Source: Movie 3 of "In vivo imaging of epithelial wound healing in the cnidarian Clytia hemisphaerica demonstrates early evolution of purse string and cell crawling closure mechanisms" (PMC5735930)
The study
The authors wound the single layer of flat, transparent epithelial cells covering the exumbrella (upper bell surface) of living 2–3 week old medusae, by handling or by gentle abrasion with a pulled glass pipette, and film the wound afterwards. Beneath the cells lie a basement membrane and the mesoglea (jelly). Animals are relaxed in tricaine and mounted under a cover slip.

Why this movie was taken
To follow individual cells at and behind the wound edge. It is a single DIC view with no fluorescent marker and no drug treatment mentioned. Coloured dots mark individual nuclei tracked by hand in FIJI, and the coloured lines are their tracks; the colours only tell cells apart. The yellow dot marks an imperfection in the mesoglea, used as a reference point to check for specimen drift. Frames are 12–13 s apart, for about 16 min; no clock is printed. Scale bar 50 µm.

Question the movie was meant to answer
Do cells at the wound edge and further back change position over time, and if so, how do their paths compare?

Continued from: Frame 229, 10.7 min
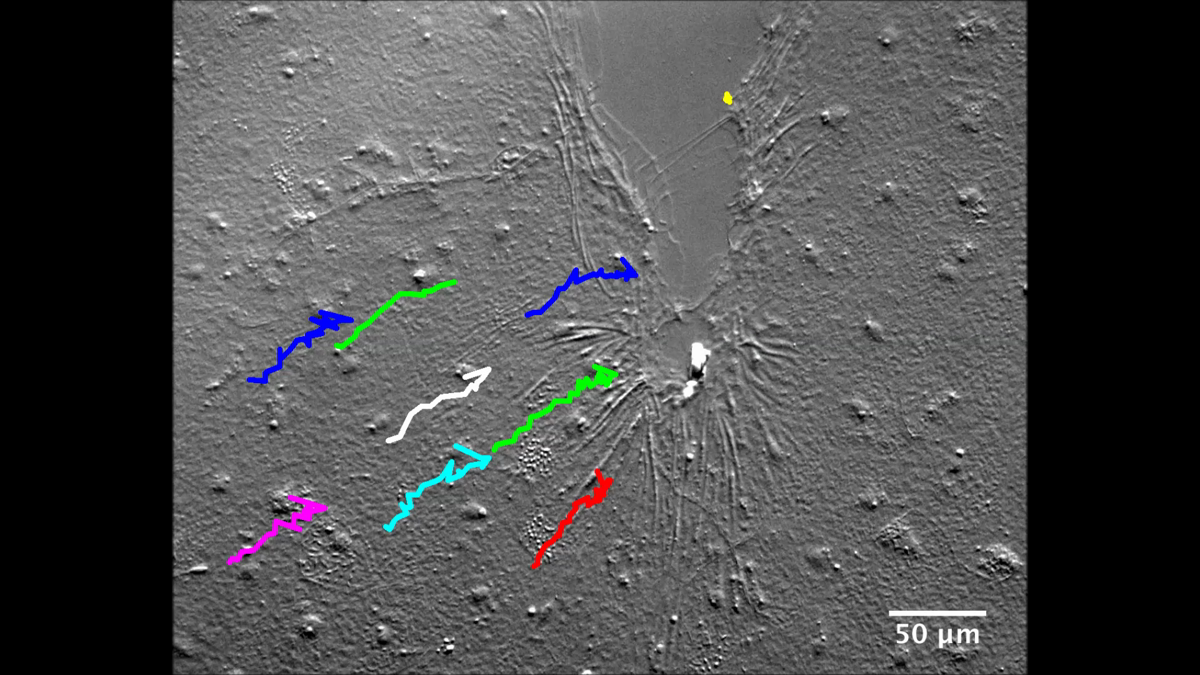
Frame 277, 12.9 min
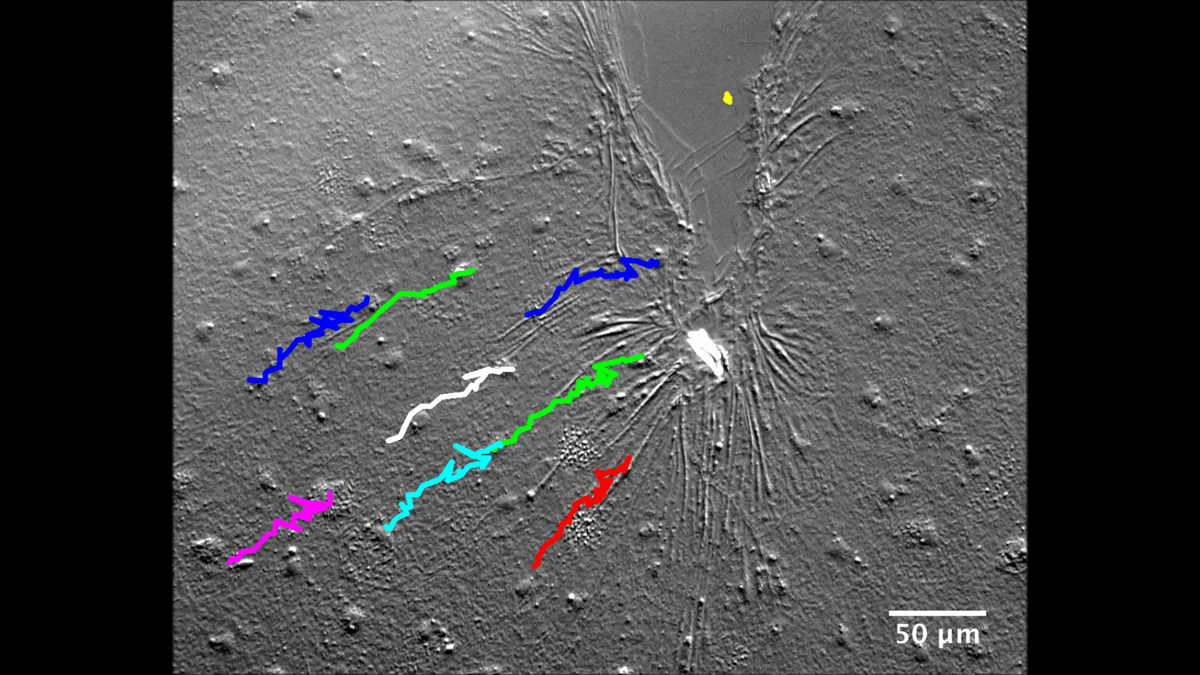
The lobed-side epithelium swings back toward the gap and resumes closing as a joined sheet. Its nuclei and granular patches move about 18–23 µm, with the largest step, nearly 10 µm, in the first 20 s or so, followed by a decaying rebound and slower advance. Because they had just been thrown back 9–14 µm, net migration is probably nearer 8–11 µm, close to the earlier pace. The quick rebound favours a transient flex of the specimen over lasting recoil of a released sheet.

Opposite nuclei also shift about 5–12 µm in the rebound direction, so only the difference counts as closure: the opening narrows by roughly 10 µm. Near-edge and far-rear cells travel similar distances, so the sheet stays coupled. Tracks lengthen less, because marks lagged behind the retreat.

Below the bridge, the pocket that the margins had sealed off shrinks around the debris to a remnant roughly 10 µm across, and the debris is turned as the tissue gathers. Longer, sharper ridges radiate back on both sides. This order, contact first and then gathering, is how other Clytia wounds finish, by contraction after lamellae meet (PMC13329811), so marginal contraction is likely here though not seen directly.

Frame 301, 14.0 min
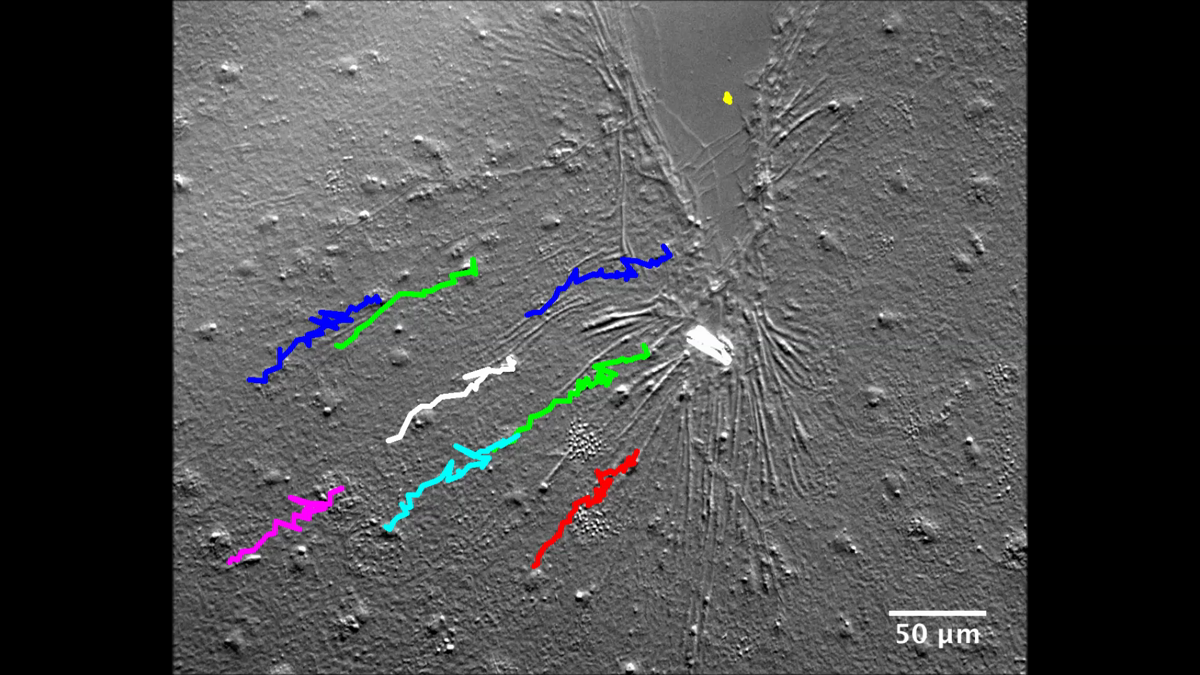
The lobed-side epithelium keeps closing as one joined sheet, and the rebound from the jolt now seems to be over. Most of its nuclei and granular patches gain about 3–6 µm in 1.1 min in small, fairly even steps, without another reversal. That is close to the pace before the jolt, so whatever drives migration probably survived it. Far-rear nuclei move at least as far as near-edge ones, so followers are still not trailing; pull through junctions and crawling across the sheet both remain possible.

Several track ends now hook along the wound. The nuclei themselves do not turn sharply: both sides simply continue their steady lengthwise slide, about 2–4 µm here, as they have since the start. The small kinks therefore reflect placement of the marks and do not show cells changing course.

Opposite nuclei hardly move inward, so closure remains lopsided. At the lower corner, the last of the sealed pocket is closing around the debris, which is turned as well as carried, and the radial ridges persist, consistent with continued gathering of the edge. The gap's lower end, now well above the debris, moves up along the wound as the margins join.

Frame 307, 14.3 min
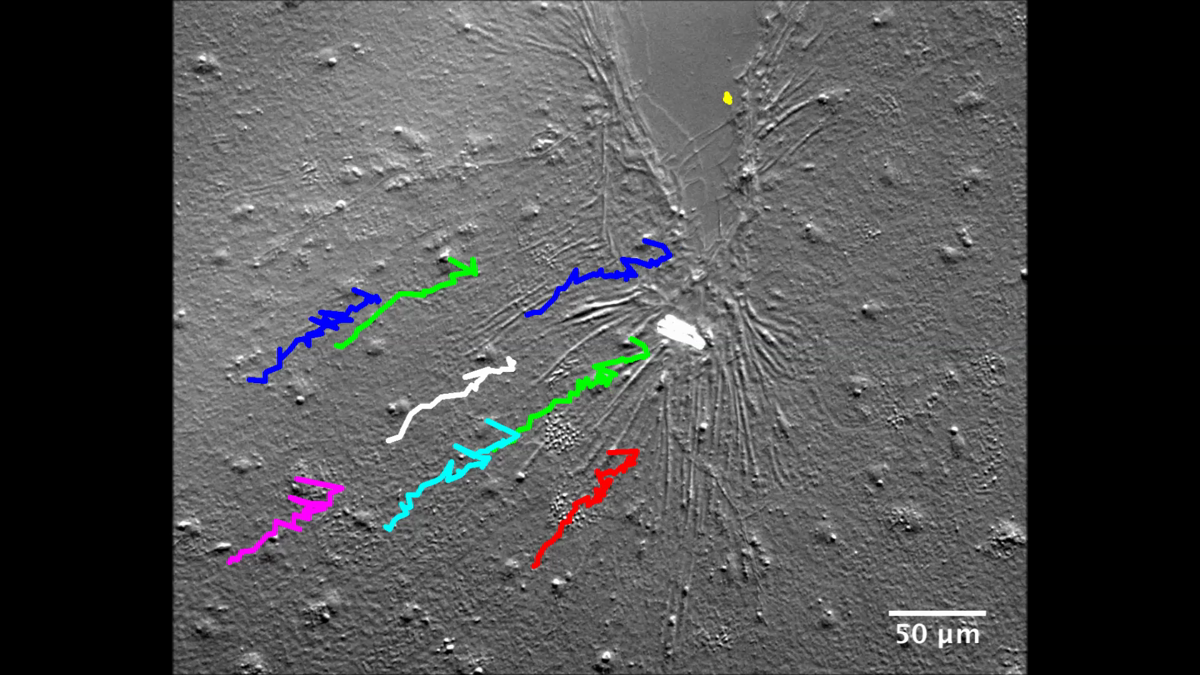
The lobed-side epithelium is jolted away from the gap a second time, in about 0.3 min. Its nuclei and granular patches shift about 9–15 µm, so most tracks hook sharply back. One rear track does not turn, although its nucleus moves with its neighbours, so that mark lags again.

This is probably a whole-specimen displacement rather than cells crawling backward. Opposite nuclei move the same way by about 6–11 µm, the corner debris by about 16 µm, and the lines across the gap shift with the margins. The displacement again changes smoothly across the bare gap, so the margins keep roughly their spacing, the puckered corner stays drawn together and the lamella persists. Released tension would instead be expected to pull the margins apart.

The repeat in similar direction and size favours an incompletely relaxed muscle twitch flexing the jelly, though slippage is possible. The reference dot and the pale specks beside it stay put while everything else around the gap moves, so they may not lie in the specimen's plane and give little guidance here. The shift grows toward the rear of the lobed side and toward the lower corner, suggesting stretching or bending besides simple translation. Net migration cannot be read across this step.

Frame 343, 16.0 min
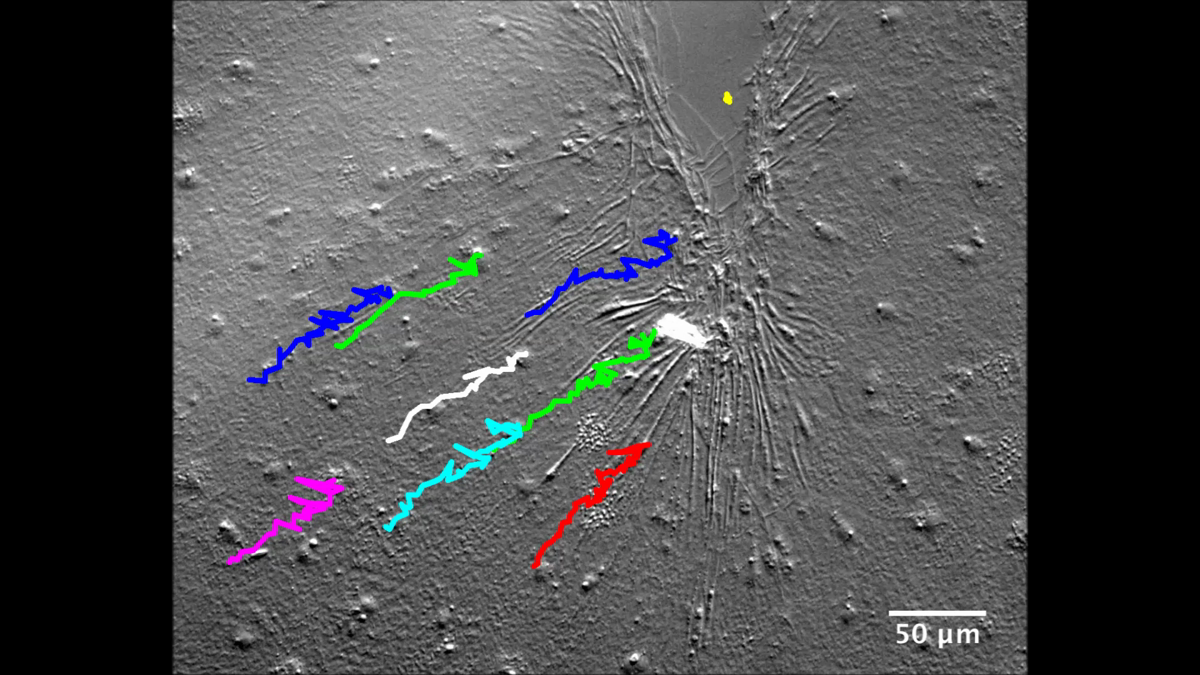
The lobed-side epithelium swings back from the second jolt and resumes closing as a joined sheet. Its nuclei and granular patches move about 13–18 µm toward the gap, fast at first and then in small forward steps, without a third reversal. Most of this recovers the 9–15 µm just lost, so net migration is probably only a few micrometres. Opposite nuclei shift the same way by about 5–11 µm, again supporting a largely reversible flex of the specimen.

The margins still converge: the opening narrows by several micrometres, its lower end moves about 20 µm farther along the wound, and ridged tissue occupies its former tip, as though the edges are zipping together. The lobe's lamella now reaches the straight lines close to the opposite margin, leaving only a narrow strip of bare matrix below them. Radial ridges persist.

The bright corner debris stays still to within about 0.5 µm while the tissue around it rebounds. It is no longer carried by the sheet, and probably rests against the cover slip or the matrix, so its motion is a poor guide to the cells.

Over the whole movie, edge and rear cells follow nearly parallel paths with little lag. The sheet moves collectively, but whether followers crawl or are pulled remains unresolved.

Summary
The exumbrella is covered by one flat sheet of cells that closes wounds by moving over exposed matrix while its cells stay joined. At 0.0 min, thin lamellae and a gathered margin bordered a gap about 100 µm or more wide, with an isolated cell remnant in it. By 3.1 min the lobed-side sheet had moved about 17–20 µm, its lamella leading. It slowed from about 7 min, most near the lower corner, as crowding increased there. The advancing margin captured the remnant, and by about 10 min both margins met just above the corner, sealing off a small pocket that then shrank around debris while ridges fanned behind it. By 16.0 min ridged tissue filled the corner, and the remaining gap's tip lay roughly 150 µm from its original position, consistent with zipping. Abrupt reversals at 10.7 and 14.3 min, each followed by recovery, were probably flexes or slips of the specimen. The opposite epithelium moved less, about 35–55 µm, largely along its margin. Lamellar crawling probably pulls the sheet and edge contraction may gather it once margins meet, but neither force was measured.

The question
Yes. Edge and rear cells both change position, following nearly parallel paths toward the gap. By 16.0 min, most track ends lay about 85–90 µm from their starts, including a near-edge cell and cells over 100 µm farther back. The extremes were about 103 µm near the lower corner and 70 µm in the far rear, but untracked nuclei both near and far moved about 75–90 µm, so any stretch is modest. Rear cells were already moving at 0.6 min. The movie answers the question clearly for the lobed side (3.1, 9.8 and 16.0 min), despite imprecise marks and the two jolts; debris that stayed fixed until 10.4 min argues against slow drift before then. Rates are less certain than distances, because the 58 separate images span only about 12 min at the stated spacing. The opposite side has no tracks. Whether followers crawl or are pulled is not answered; in later work on large Clytia wounds, submarginal cells relocalize actin to their fronts and protrude, probably triggered by pull from the row ahead (PMC13329811).

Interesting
1. Straight lines leave the opposite margin from the start and span the matrix to the lobe by 8–10 min. They may be strands stretched between the margins, lamellar folds, or wrinkles made by cell traction, which would mean that the edges deform the mesoglea. They shift with the margins during the jolts, which does not separate these. Confidence is low. Embedded beads with traction mapping, plus a membrane label, would distinguish them.

2. Closure is lopsided: the lobed side travels far, while opposite nuclei slide mainly along the wound. I am confident of the asymmetry but not its cause, which could be adhesion, tension, wound shape or mounting. Tracking both sides in differently oriented wounds, and laser cuts to compare recoil, would test this.

3. Ridges fan from the converging corner before the margins meet and sharpen afterwards. In other Clytia wounds a marginal actomyosin cable forms early but contracts mainly once lamellae meet or lack free matrix (PMC13329811), so the early ridges may be passive crowding and the later ones contraction. The ridges are clear, but a cable here is a guess. Imaging F-actin and myosin live, cutting the margin, and comparing myosin inhibition with blocked lamellipodia would separate these.

